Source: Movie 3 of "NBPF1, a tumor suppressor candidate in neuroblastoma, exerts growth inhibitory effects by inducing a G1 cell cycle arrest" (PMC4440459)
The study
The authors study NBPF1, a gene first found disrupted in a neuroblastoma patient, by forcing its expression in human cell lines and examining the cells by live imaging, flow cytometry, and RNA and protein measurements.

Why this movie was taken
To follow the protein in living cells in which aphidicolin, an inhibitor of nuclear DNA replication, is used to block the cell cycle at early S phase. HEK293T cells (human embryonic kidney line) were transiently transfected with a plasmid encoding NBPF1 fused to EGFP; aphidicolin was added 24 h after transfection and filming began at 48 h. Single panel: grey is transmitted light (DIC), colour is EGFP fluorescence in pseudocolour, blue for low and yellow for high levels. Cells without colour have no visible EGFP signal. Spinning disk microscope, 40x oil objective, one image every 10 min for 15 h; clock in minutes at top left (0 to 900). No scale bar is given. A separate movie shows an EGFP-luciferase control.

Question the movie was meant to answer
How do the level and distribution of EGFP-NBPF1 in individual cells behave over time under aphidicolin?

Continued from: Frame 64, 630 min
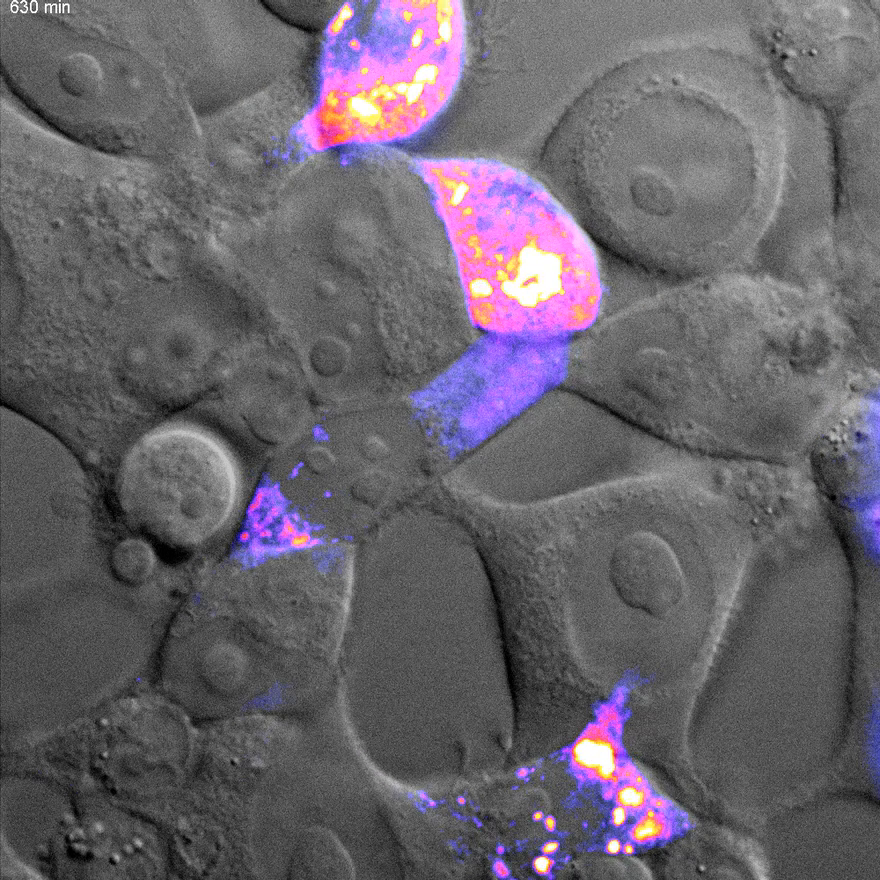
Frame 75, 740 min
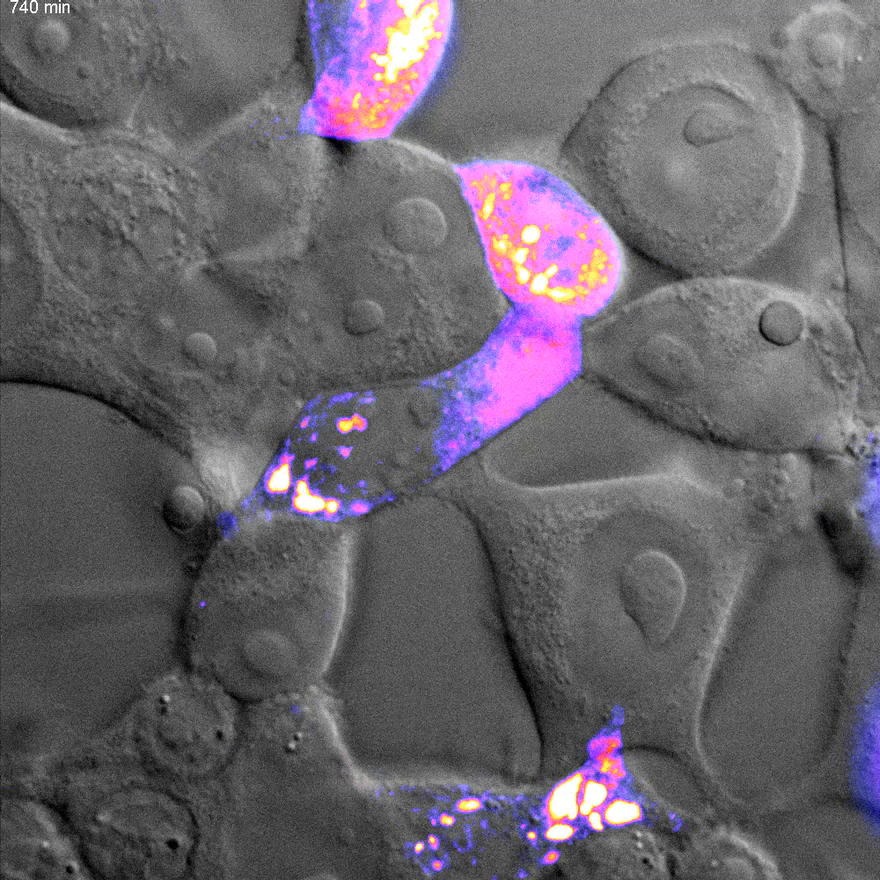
The late expresser now converts a scattered EGFP-NBPF1 pool into large deposits: puncta in its wedge brighten from about 640-660 min, two bodies at that pole are saturated by 690-710 min, and others spread around its signal-poor nucleus. Continued synthesis feeding aggregates or vesicles would explain this, as in the lower expresser, whose bodies cluster into larger saturated masses.

The fluorescent sheet below the weaker cell probably belongs to this late expresser. It abuts the same nucleus, meets the weaker cell at a sharp intensity step, and by 740 min joins the fluorescent rim around that nucleus. Its diffuse signal rises, most clearly from 720 min, consistent with synthesis or thickening; inflow from the weaker cell cannot be excluded. The rounded neighbour that lost its signal shows a weak corner patch until about 670 min and then stays essentially dark, so its loss lasts through this interval.

The weaker cell's mass appears whole or as separate bodies from frame to frame, probably with focus, and is in pieces at 730-740 min. The brighter cell regains a saturated cluster from 660 min, favouring focus changes over permanent fragmentation. The EGFP-negative rounded cell blurs out of focus, with only a small bleb-like sphere sharp at 740 min. No cell visibly divides.

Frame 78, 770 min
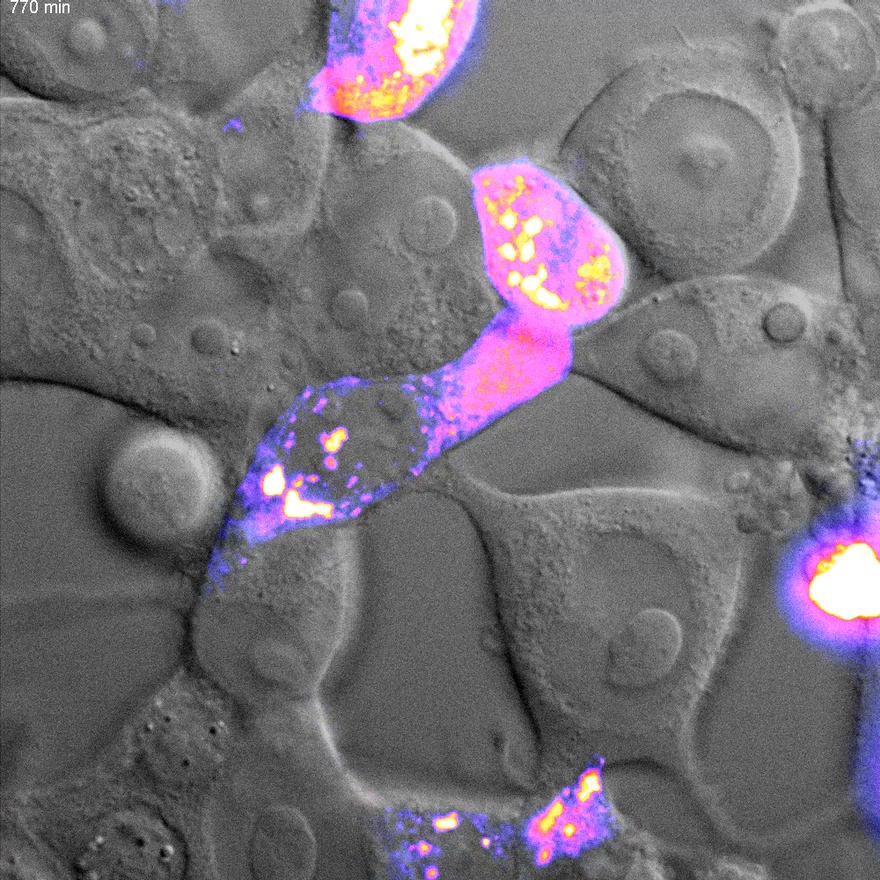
The late expresser keeps gaining EGFP-NBPF1 in its diffuse pool: the cytoplasmic sheet beside the weaker cell becomes speckled with higher signal at 760-770 min without growing. Synthesis continuing under aphidicolin fits this, with thickening or inflow still possible. Its saturated deposits persist at the far pole, where a weakly fluorescent process advances from 760 min over the rounded neighbour that has lost its own signal, probably a new protrusion. Its nucleus stays signal-poor.

The weaker cell's deposits remain separate bodies around a nucleus that is distinctly signal-poor at 750 min, again arguing against nuclear import. The lower expresser's saturated cluster looks smaller at 770 min, but one frame cannot separate dispersal from defocus.

A very strong expresser shows at the field edge at 750 min, is out of view at 760 min, then returns saturated, perhaps a loosely attached cell. The EGFP-negative round cell is back in focus by 750 min, full-sized and smooth without its earlier blebs, so it has neither burst nor left. No cell visibly divides.

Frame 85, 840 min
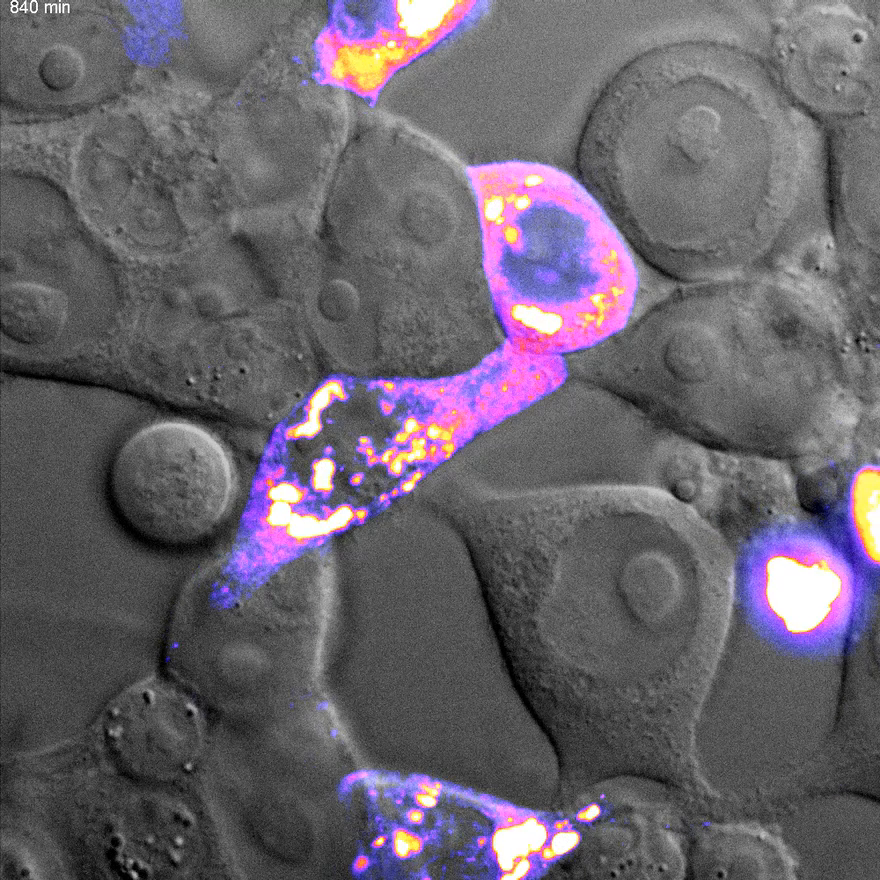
The late expresser keeps packing EGFP-NBPF1 into deposits around its nucleus. Small perinuclear puncta brighten and multiply between 790 and 820 min; by 830 min saturated bodies flank the nucleus on nearly all sides and persist at 840 min. The abrupt final step coincides with sharpening of nuclei elsewhere, so refocusing probably exaggerates it, but the earlier brightening fits continued synthesis feeding aggregates or vesicles. The diffuse signal in its sheet looks weaker at 840 min; this comes with the same focus change, so it is poor evidence that deposits are capturing soluble fusion.

The weaker cell's nucleus, reduced to a streak until 800 min, is broad and clearly signal-poor from 830 min, supporting cytoplasmic retention; its faint signal may be out-of-focus cytoplasm or a small nuclear fraction. The lower expresser's cluster nearly vanishes by 790 min and returns large and saturated at 830 min, so its earlier shrinkage was probably defocus.

A weak, diffuse patch of the fusion appears at the field edge near the brighter cell from about 800 min and is larger at 840 min. A dark cell may be starting to show EGFP, or a faint one may be moving into view. The rounded cell that lost its signal stays essentially dark. No cell visibly divides.

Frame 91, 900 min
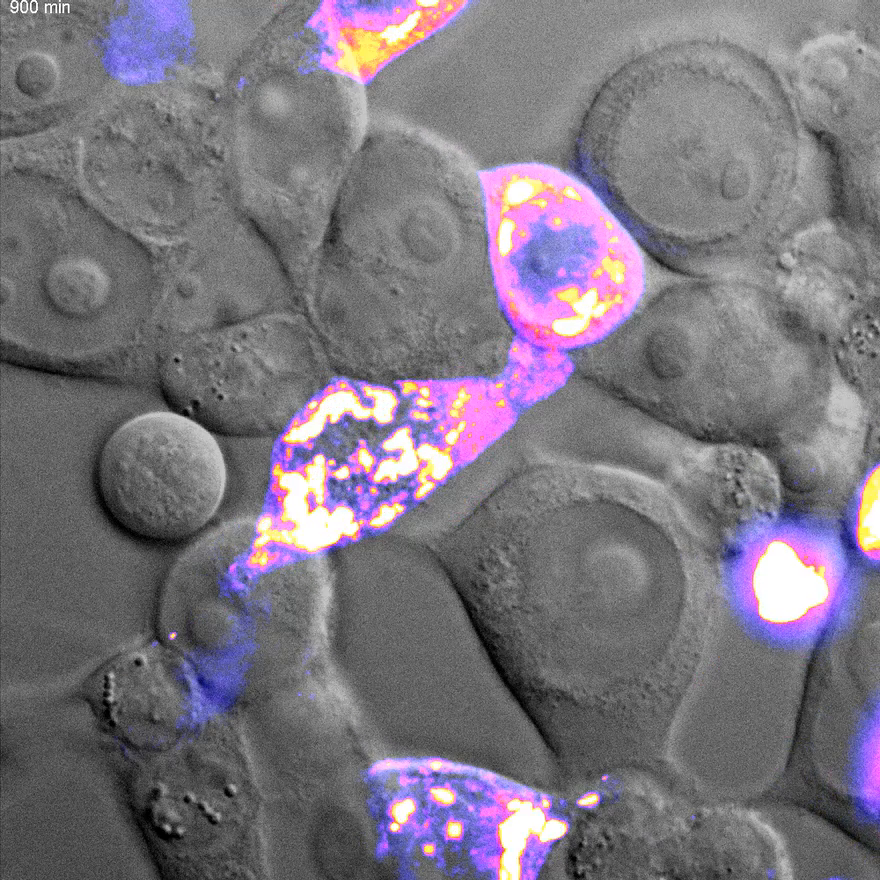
The established expressers end the 15 h still holding EGFP-NBPF1 in cytoplasmic deposits, with no visible division. In the late expresser, the saturated bodies shrink to scattered puncta at 860-890 min, then form a dense, lobed network around and across the nuclear region at 900 min. The lower expresser's deposits dim and return on the same schedule, so both swings are mostly defocus. Yet the network covers more of the late expresser than at 840 min, consistent with continued synthesis feeding aggregates or vesicles.

The weaker cell's nucleus is veiled at 860-890 min and signal-poor again at 900 min, while its deposits look larger. The weak patch near the brighter cell stays diffuse from 850 to 900 min, without deposits. Another faint patch appears beyond the late expresser's tip from about 880 min and is distinct by 900 min, perhaps a new protrusion or a newly detectable expresser.

Overall, most cells that can be followed accumulate and cluster the fusion in the cytoplasm, while one faint cell lost its signal earlier. Whether this reflects NBPF1 itself, overexpression or the drug needs the luciferase control and undrugged cells.

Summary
HEK293T cells translate EGFP-NBPF1 from transfected plasmid. Aphidicolin stalls nuclear DNA replication but should leave transcription and translation running, so without division the protein can build up. No cell visibly divides in these 15 h.

At 0 min the fusion in the two central neighbours is mostly diffuse cytoplasmic signal around a signal-poor nucleus; an edge cell already holds bright patches. The weaker neighbour gains signal by 120-200 min with little change in area, then contracts, forms foci from about 250 min and gathers them into large deposits by 610 min. Other cells follow later: the lower faint expresser shifts from a wedge at 440 min to puncta by 520 min and saturated bodies by 740 min. A late expresser, dark until about 440 min, builds puncta by 610 min and a dense network by 900 min. The rounded cell touching it does the reverse: faint from about 70-120 min, it shows a nearly closed rim at 420 min, then fades by about 550 min and stays essentially dark. The brighter cell holds a large cluster by 350 min that comes and goes, largely with focus. Meanwhile the layer retracts and gaps widen, with or without expression.

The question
Partly answered. Most cells that can be followed gain EGFP-NBPF1 over hours, starting at different times, and shift it from diffuse cytoplasm to bright deposits; one faint cell loses it without dividing. Compare 0, 200, 420, 560, 740 and 900 min. Nuclei stay signal-poor when sharply focused (200 and 440 min, and mostly at 900 min), so lasting nuclear entry is unsupported.

The companion movies help. Under aphidicolin, EGFP-luciferase stays mostly smooth, enters nuclear regions and shows no comparable build-up of deposits, so the drug alone does not explain the clustering. Without aphidicolin, one bright EGFP-NBPF1 cell loses most of its signal within about 5 h, while others hold or gain it; the drugged movie shows no such steep loss in a strong, continuously visible cell. In the undrugged luciferase movie, an EGFP-negative cell rounds up and divides. The absence of division here therefore fits the block, but S-phase arrest is not shown.

Focus changes, cell thickening and saturation prevent measuring the rise or separating synthesis from slower degradation. Few cells are traceable, edge cells come and go, and one field per condition cannot establish drug dependence. Luciferase also differs from NBPF1 in size and folding.

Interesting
1. Deposits follow accumulation in at least three cells. The fusion may cluster above a threshold concentration, or collect in aggresomes or vesicles. In COS-7 cells, small aggregates of another GFP fusion travel along microtubules into a perinuclear mass (PMC1090566). The sequence is fairly certain, its nature unknown. Test with photobleaching, vimentin, p62 and LAMP1 staining, nocodazole and a range of plasmid doses.

2. Two touching cells take opposite courses: the rounded one fades at 540-550 min while its neighbour, the late expresser, brightens. Independent plasmid loss or shutdown, degradation in the first and late expression in the second would explain it; transfer or overlapping thin cytoplasm is less likely but not excluded. The late expresser also seems polarised, with diffuse signal in the sheet touching the weaker cell and puncta at the far pole at 740 min. Assignment of that sheet is moderately uncertain. Test with a membrane marker, z-stacks and photoactivation of one cell.

3. Some EGFP-negative cells have very large nuclei with prominent, rounded nucleoli by 740-900 min, while the layer retracts. Growth without division is plausible, but nuclei were already large at 0 min. Confidence is low to moderate. Test with DNA-content, EdU and nucleolar markers, plus volume measurements with and without drug.

